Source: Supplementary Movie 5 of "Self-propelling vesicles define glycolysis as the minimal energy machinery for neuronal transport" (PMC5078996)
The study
The authors ask how fast transport of vesicles along axons gets its energy, and whether the enzymes of glycolysis have a part in it. They work with vesicles purified from mouse brain and with cultured rat cortical neurons.

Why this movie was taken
It belongs to a series in which enzymes of the ATP-producing phase of glycolysis are silenced one at a time; here it is pyruvate kinase (PK). Embryonic (E17) rat cortical neurons express BDNF-mCherry, which marks vesicles carrying BDNF, a known fast-transport cargo. They grow in microfluidic chambers; the filmed region is the distal part of the microchannels, which only axons reach. Left: control siRNA ("Si-CTRL"). Right: siRNA against PK ("Si-PK"). The display is greyscale and appears inverted, so labelled vesicles should be dark spots. Nothing says what the long lines are or which end faces the cell bodies. Spinning-disk confocal, one image every 0.2 s for 30 s; printed clock 0 to 29 s. Scale bar 5 µm.

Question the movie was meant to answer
How do BDNF-mCherry vesicles move in axons with control siRNA and with PK siRNA, and does their movement differ in speed or direction?

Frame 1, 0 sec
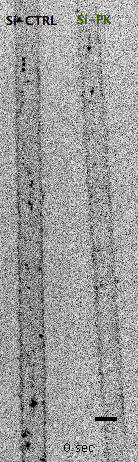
These axons carry BDNF in membrane vesicles that motors haul along microtubules: kinesins outward toward the axon tip, dynein back toward the cell body. In other work such cargo moves at about a micron per second or faster, with pauses and reversals, and every motor step costs ATP. Pyruvate kinase makes ATP in the last step of glycolysis, converting phosphoenolpyruvate and ADP to pyruvate. If enzyme near or on the vesicles fuels their motors, silencing it should slow or stall them; if mitochondrial ATP diffusing through the axon suffices, they should run almost normally.

The knockdown was set up before filming, so the two conditions are compared as established states. In the control, BDNF-mCherry vesicles are scattered along the channel, with a row of three close together near one end and larger spots, possibly clustered vesicles, near the other. In the PK-silenced channel only two are clear, both near one end, with fainter candidates close to the noise. The paired long lines, about 5 µm apart, are probably channel edges or axons lying along them. The sparser PK cargo could reflect reduced delivery, but also fewer axons or weaker expression. One frame cannot reveal which vesicles are moving, or how fast.

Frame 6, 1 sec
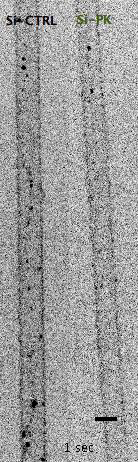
Motors are carrying at least one BDNF vesicle along a control axon. In the middle of the channel, an elongated spot resolves into two: one vesicle stays almost in place while its partner pulls away along the axon, covering roughly 2-3 µm within the second. That steady run in one direction fits motor-driven fast transport rather than diffusion. Whether kinesin or dynein drives it is unknown, because the axon's orientation is not given. The middle vesicle of the former row of three also shifts toward its neighbour until the two can no longer be told apart, perhaps because one is passing the other.

Other control vesicles, including the large clusters, barely move, so paused cargo is present even with PK intact. In the PK-silenced axons, the two clear vesicles stay where they were. That fits motors short of ATP, but two vesicles over one second could equally be in ordinary pauses or anchored, and the fainter candidates cannot be followed through the noise.

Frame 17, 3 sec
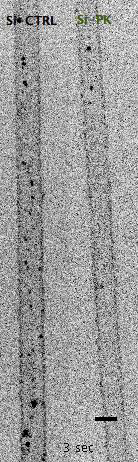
Control axons are now moving BDNF vesicles in both directions. In the former row of three, the merged spot separates: one vesicle stays behind while another runs 3-4 µm toward the large clusters, with most of that distance covered late in the interval. The earlier merging was therefore an encounter or brief pause before motors resumed hauling. In mid-channel, the vesicle that had pulled away keeps running toward the clusters for about 9 µm more at roughly 4 µm/s, although it is faint. The partner it left now travels the opposite way for about 2-2.5 µm, slowing as it goes, and another faint vesicle farther along advances nearly 3 µm in that same direction, crossing the outgoing runner.

Axonal microtubules are known to point plus-end outward, so if these axons all entered from the cell-body side, opposite runs imply that both kinesin and dynein are working, though not which is which. The large control clusters remain parked.

In PK-silenced axons, one clear vesicle stays put and the other creeps well under a micron. That contrast fits underpowered motors, but two vesicles cannot exclude ordinary pausing or tethering.

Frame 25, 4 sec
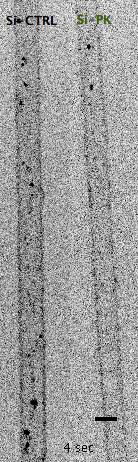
A control axon is again hauling a BDNF vesicle over a long distance. Near the remaining pair of the former row, the single spot where the earlier runner ended resolves into two. One vesicle stays put while the other advances about 4 µm toward the large clusters in a little over a second, without an obvious stop. The simplest reading is that the runner met a parked vesicle and continued in the same direction, though the parked one could have departed instead. Either way, neighbouring cargo at almost the same place behaves differently, so motor attachment, regulation or tethering on each vesicle probably matters as well as the local ATP supply.

The pair stays at its site but shuffles, its members closing up and separating again over about a micron, while the large clusters remain parked. In mid-channel, the faint vesicle moving away from the clusters covers another 2-3 µm at over 1 µm/s, and the fast one going the other way becomes too faint to follow.

In PK-silenced axons, one clear vesicle holds its position and the other shifts by about half a micron at most. Neither makes a run, which fits weakened motors but still does not exclude long pauses or anchoring.

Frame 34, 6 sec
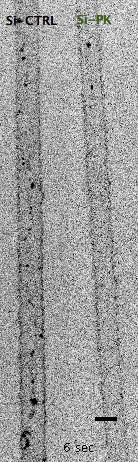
Motors in the control axon send a BDNF vesicle out of the former pair, away from the large clusters. It runs about 3 µm in under a second, merging briefly with its partner, and emerges as a fainter spot about 2 µm beyond it, so the closing-up was a passing encounter. A fainter streak half a second earlier suggests that another vesicle had left the same site in the same direction. Meanwhile the runner that passed the parked vesicle covers about another 2 µm toward the clusters, then fades. A weak spot lies there, but an equally weak one was present before it came, so the runner may have moved out of focus rather than stopped.

In mid-channel, a vesicle closes about 2 µm on the brightest parked one from the cluster side until the two merge. At the far end, the largest cluster opens from compact lumps into a curved, loop-like arrangement, so the cargo there is parked as a group yet still rearranging locally, perhaps vesicles shuffling within an axonal swelling.

In PK-silenced axons, one clear vesicle shifts about a third of a micron and the other holds its place. Neither runs, though so few vesicles still cannot separate energy shortage from anchoring.

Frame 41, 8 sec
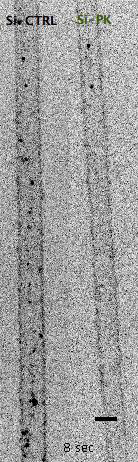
Motors carry a BDNF vesicle out of the bright parked spot in the control axon and haul it about 5 µm in roughly a second, away from the large clusters, until it draws up beside another vesicle. It is probably the one that had just closed on the bright spot from the cluster side, now passing it, since the direction is the same; a swap with a vesicle parked there cannot be excluded. The steady one-way advance is too fast and directed for diffusion. A bright vesicle also comes into view about 6 µm farther toward the clusters than the place where the earlier runner faded, already moving that way. If it is the same one, it covered the unseen stretch at around 3 µm/s, without a lasting stop. Near the opposite end, the vesicle that had passed its partner runs another micron or so before noise hides it.

In the largest cluster, the loop breaks into separate lumps without leaving, so cargo there is still rearranging locally.

In PK-silenced axons, the two clear vesicles again hold their places, and a faint spot mid-channel stays put while detectable. Control cargo keeps running while these do not, which strengthens the contrast, but the sample remains too small to exclude anchoring.

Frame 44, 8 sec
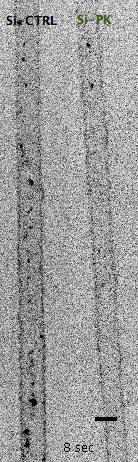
Motors in the control axons are moving two BDNF vesicles toward each other. One vesicle advances about 1.4 µm toward the large clusters in roughly 0.6 s, and its steps lengthen from frame to frame, so it seems to be speeding up to about 2 µm/s or more, within the range of fast axonal transport. Facing it, part of the pair formed by the last runner shifts a little under 1 µm the other way, away from the clusters. The pair blurs into an elongated, fainter signal, perhaps because the runner is restarting and leaving its partner behind. The two could be on separate microtubules or in separate axons, so they need not be about to collide.

The bright vesicle the runner left and the large clusters remain parked.

In the PK-silenced axons, the two clear vesicles shift by no more than about a quarter of a micron, and the faint mid-channel spot holds its place. Such a short interval adds little to that contrast.

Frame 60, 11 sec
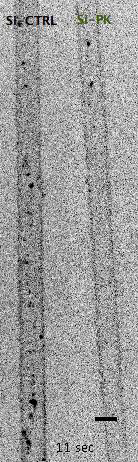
A motor team in a control axon hauls a BDNF vesicle about 9 µm, up to and into the bright parked spot. The elongated signal of the last note tightens into one spot and advances at nearly 3 µm/s, slowing only briefly beside a parked vesicle. In mid-interval the bright spot sheds a smaller vesicle, which moves slowly the other way, away from the clusters. The runner meets it head-on, overlaps for a few tenths of a second and carries on, reaching the bright spot while the oncoming one sits about 2.5 µm behind it. Passing without a halt suggests separate microtubules, or separate axons, at nearly the same place.

At the end the merged bright spot has shifted about half a micron toward the large clusters, partly because the runner now overlaps it. The clusters themselves remain parked, with a small vesicle lingering about 3 µm beyond one of them.

In PK-silenced axons, the two clear vesicles creep about half a micron at most, and a fainter one creeps nearly a micron the same way. The faint mid-channel spot is hard to follow through noise, which is not evidence of departure. Eleven seconds without a run in the clear vesicles strengthens the contrast, but anchoring remains possible.

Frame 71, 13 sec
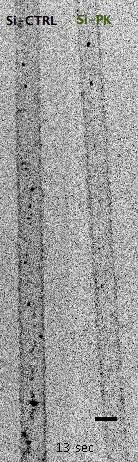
The runner in the control axon passes the bright parked vesicle, and its motors carry it out the other side. The merged spot splits at the start of the interval. The emerging vesicle covers about 2-3 µm toward the large clusters within the first half-second or so, holds for nearly a second, then runs on to finish nearly 5 µm from the bright one's place. It continues the arriving vesicle's direction and pace, so it is most simply the same vesicle, though a swap during the overlap cannot be excluded. A run, pause and restart in the same direction suggests that the motors stayed engaged or quickly rebound, rather than reversing.

The bright vesicle holds still, then shifts about 0.8 µm the same way as the second run begins, and a small vesicle ahead creeps about 1 µm. On the other side, the vesicle that had come out of the bright spot drifts a further micron or so away from the clusters, more slowly than a fast run. The large clusters stay parked.

In PK-silenced axons, both clear vesicles remain in place through these two seconds. A faint mid-channel spot, barely above noise, makes no detectable run either.

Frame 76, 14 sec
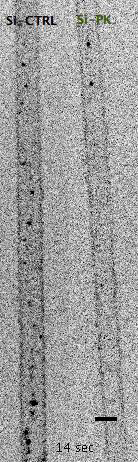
Motors keep pulling the runner that passed the bright vesicle along the control axon, still toward the large clusters, with no pause this time. It covers about 3.5 µm in one second in nearly equal steps. That is fast even for axonal transport and suggests the motors stayed engaged on an unobstructed track. It then draws level with the small vesicle ahead, which has itself crept about a micron the same way, and the two end as one spot. This could be overtaking, a shared stopping place or an overlap of separate axons; nothing shows fusion.

The bright vesicle slips about 0.7 µm in the same direction, mostly in the first half-second, then stops. The cargo that had been drifting the opposite way creeps about a micron more until a parked vesicle hides it, and the large clusters stay parked.

In PK-silenced axons, both clear vesicles and the faint mid-channel spot hold their places. The faint spot's persistence at one site makes it more credible as a real, stationary vesicle. A second, fainter vesicle nearby shifts a little under a micron toward the end holding the clear pair.

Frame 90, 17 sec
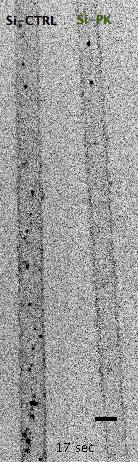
Motors in the control axon carry a BDNF vesicle through last note's meeting point and on toward the large clusters for about 10 µm. The overlapping pair separates as one vesicle, probably the earlier runner, advances at roughly 3-4 µm/s, then slows where a fainter vesicle had been sitting. The overlap was therefore an encounter, not fusion. Its small partner lingers, then creeps probably 1-2 µm the same way, so neighbouring cargo still differs in motor engagement.

Nearer the end away from the clusters, another small vesicle moves about 4 µm in the opposite direction, until it can no longer be told apart from a parked one. Transport in both directions thus continues with PK present, while the bright vesicle and the large clusters stay put.

In the PK-silenced axons, motors are also hauling cargo. A vesicle so faint that it shows only when neighbouring frames are combined runs about 4 µm toward the end holding the clear pair, at close to 1.5 µm/s. That speed is slower than the fast control run but ordinary for this cargo: BDNF-GFP in cortical axons averaged about 0.7 µm/s [PMC1180452]. The two clear vesicles hold to within a few tenths of a micron and the other faint spot stays put. PK silencing has therefore not arrested all transport here.

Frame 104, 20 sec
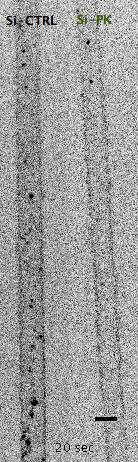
Motors in the control axon restart the vesicle that had just slowed and haul it another 8 µm or so toward the large clusters. It moves fast at first, slows to under about 2 µm/s in mid-run, speeds up again, then slows about 1.4 µm short of a parked vesicle. Its slowing in the last note was therefore only a hesitation. Such changes of pace could reflect shifting motor engagement or crowding rather than fuel supply.

Near the opposite end, the small vesicle that had merged with a parked one leaves it again, still heading away from the clusters. It runs about 5 µm to the next parked vesicle, overlaps it for a few tenths of a second, then runs about 3 µm beyond and stops. In all it covers about 8 µm in roughly two seconds, passing two parked vesicles on the way. The bright vesicle shifts about a micron toward the clusters, which remain parked.

In PK-silenced axons, the faint runner goes about 2 µm farther in the same direction, then stops and slips back slightly, ending a run of about 7 µm. The two clear vesicles shift less than half a micron, and the other faint spot keeps its site. Transport thus continues in at least one direction without normal PK, on sparse cargo.

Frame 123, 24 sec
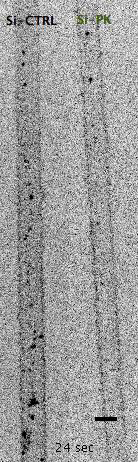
In the PK-silenced axons, one of the two clear BDNF vesicles now makes sustained headway. It creeps toward the nearer channel end, slowly at first, then at about 0.7 µm/s in the last second or two, for about 2 µm in all. The steady direction suggests that motors are pulling it, probably under some remaining ATP supply. This makes permanent anchoring unlikely for this vesicle. Its neighbour shifts only about a third of a micron, so drift of the whole channel does not explain the advance. The recent faint runner slips back nearly a micron and the other faint spot stays put. Together with that run, this advance fits reduced or intermittent transport better than complete arrest, though so few vesicles cannot establish it.

In the control axon, the runner probably passes the parked vesicle it had approached. It travels 6-7 µm farther toward the large clusters in under two seconds, then slows to about 1 µm/s near other parked cargo. The bright vesicle stays put. The largest cluster spreads into irregular lobes, and late in the interval a vesicle draws out of it, about 3 µm toward the nearer channel end. Cargo parked there can therefore still be picked up by motors.

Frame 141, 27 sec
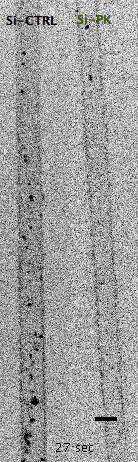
The PK-silenced axon keeps its one mobile clear BDNF vesicle moving the same way, but slowly. The vesicle covers another 1.5 µm or so toward the nearer channel end, mostly in the first two seconds, then almost stops. An average near 0.5 µm/s is well below the fast control runs, which fits weakened motors, yet it lies within the spread reported for BDNF vesicles in cortical axons, 0.73 ± 0.26 µm/s [PMC1180452], so this carrier might also be normal. Its neighbour shifts about a third of a micron, and the faint mid-channel spot holds its place.

Control motors also show slow, intermittent hauling here. Near the end away from the large clusters, a parked vesicle advances nearly 2 µm toward them in about a second, then stops. Close to the clusters, the parked spot stretches and later sheds a vesicle, possibly the earlier runner, which moves about 2 µm the same way, while a small one ahead waits, then creeps almost as far. The bright vesicle stays parked. The vesicle drawn out of the largest cluster goes on more than a micron to the edge of the filmed region, while the cluster pulls in to a compact mass at about 26 s and then lengthens again.

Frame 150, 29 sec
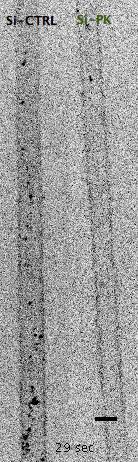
The control motors are still hauling BDNF vesicles in short, intermittent runs, in both directions, as filming ends. Near the end away from the large clusters, the vesicle that had just stopped waits about half a second, then travels about 2.5 µm farther toward them. Behind it, another closes roughly 2 µm on its neighbour late in the interval, until the two overlap. In mid-channel, a vesicle moves about 2.5 µm the opposite way. The vesicle shed near the clusters now stays parked, but the small one ahead of it advances about 2.5 µm to within a few microns of the bulkiest compact cluster. Another small vesicle beyond that cluster moves about 2 µm in the same direction, to the edge of the spread-out cluster. The bright vesicle stays parked.

In the PK-silenced axon, the mobile clear vesicle creeps half a micron at most, partly obscured by the printed label, and its neighbour holds its place. Over the whole movie, control cargo runs repeatedly and in both directions, while PK-silenced cargo shows one faint run, one slow advance and otherwise near-stasis. That fits PK-derived ATP supporting fast transport, probably without being its only fuel. So few vesicles cannot establish the speed difference, or whether one direction suffers more.

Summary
BDNF vesicles travel along axonal microtubules, hauled by kinesin outward and dynein back toward the cell body, and each motor step uses ATP. In the control channel this traffic never stopped for long. One faint vesicle covered about 13 µm toward the large clusters at nearly 4 µm/s by 4 s, and others were running the opposite way by 3 s. The longest run, followed from 8 to about 25 s, carried one vesicle about 47 µm at a mean of 2.7 µm/s. It met an oncoming vesicle, passed the bright parked one (11 s), held for under a second, then ran on with changes of pace. Another vesicle ran about 8 µm the other way past two parked ones (17-20 s). The large clusters stayed at their site while rearranging, and one released a vesicle at 22-26 s. In the PK-silenced channel, only two vesicles were clear, with a few fainter ones. The clear pair crept the same way by 20 s, about 1.5 and 2.3 µm. One faint vesicle ran about 7 µm in six seconds (13-19 s, averaging 1.2 µm/s). From 20 to 27 s one clear vesicle advanced near 0.5 µm/s, then nearly stopped.

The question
Partly. Control vesicles run repeatedly in both directions, often at 2-4 µm/s, between pauses. PK-silenced vesicles mostly creep or stand still, with one moderate run, one slow advance and no run at the top control speeds. Compare 0, 11 and 20 s for the clear pair's near-stasis, 13-19 s for the fast control run and the faint PK run, and 20-29 s for the PK advance, whose end the label partly hides. The contrast fits PK-derived ATP supporting fast transport, with some other supply or residual PK remaining. With one channel per condition and so few PK vesicles, it is not proof: 0.5-1.2 µm/s is ordinary for BDNF vesicles in cortical axons [PMC1180452], and a vesicle in the control channel of Supplementary Movie 1 moves at only about 0.7 µm/s. Nearly all net PK movement is toward one end, but axon orientation is unknown, so whether one direction suffers more cannot be judged.

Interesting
First, control runners pass parked and oncoming vesicles almost unhindered (4-12, 17-20 s). They could use separate microtubules in one axon, or separate axons in one channel. I am confident of the passing, less so of who leaves each overlap. Two-colour imaging of cargo and microtubules, in singly labelled axons, would test it.

Second, the largest control cluster opens into a loop at 6 s, spreads by 24 s, draws in near 26 s and lengthens again, shedding a vesicle. It could be vesicles shuffling in a swelling, or one tubular compartment changing shape. The change is clear, its identity uncertain. Super-resolution imaging with endosome and lysosome markers, or correlative electron microscopy, would distinguish these.

Third, the two clear PK vesicles creep together through 20 s. Stage drift is unlikely, because the channel edges stay within about 0.1 µm and another spot shifts only about half a micron. Weakened motors or local movement of the axon remain possible. Tracking them against mitochondria, then restoring siRNA-resistant PK, would help.

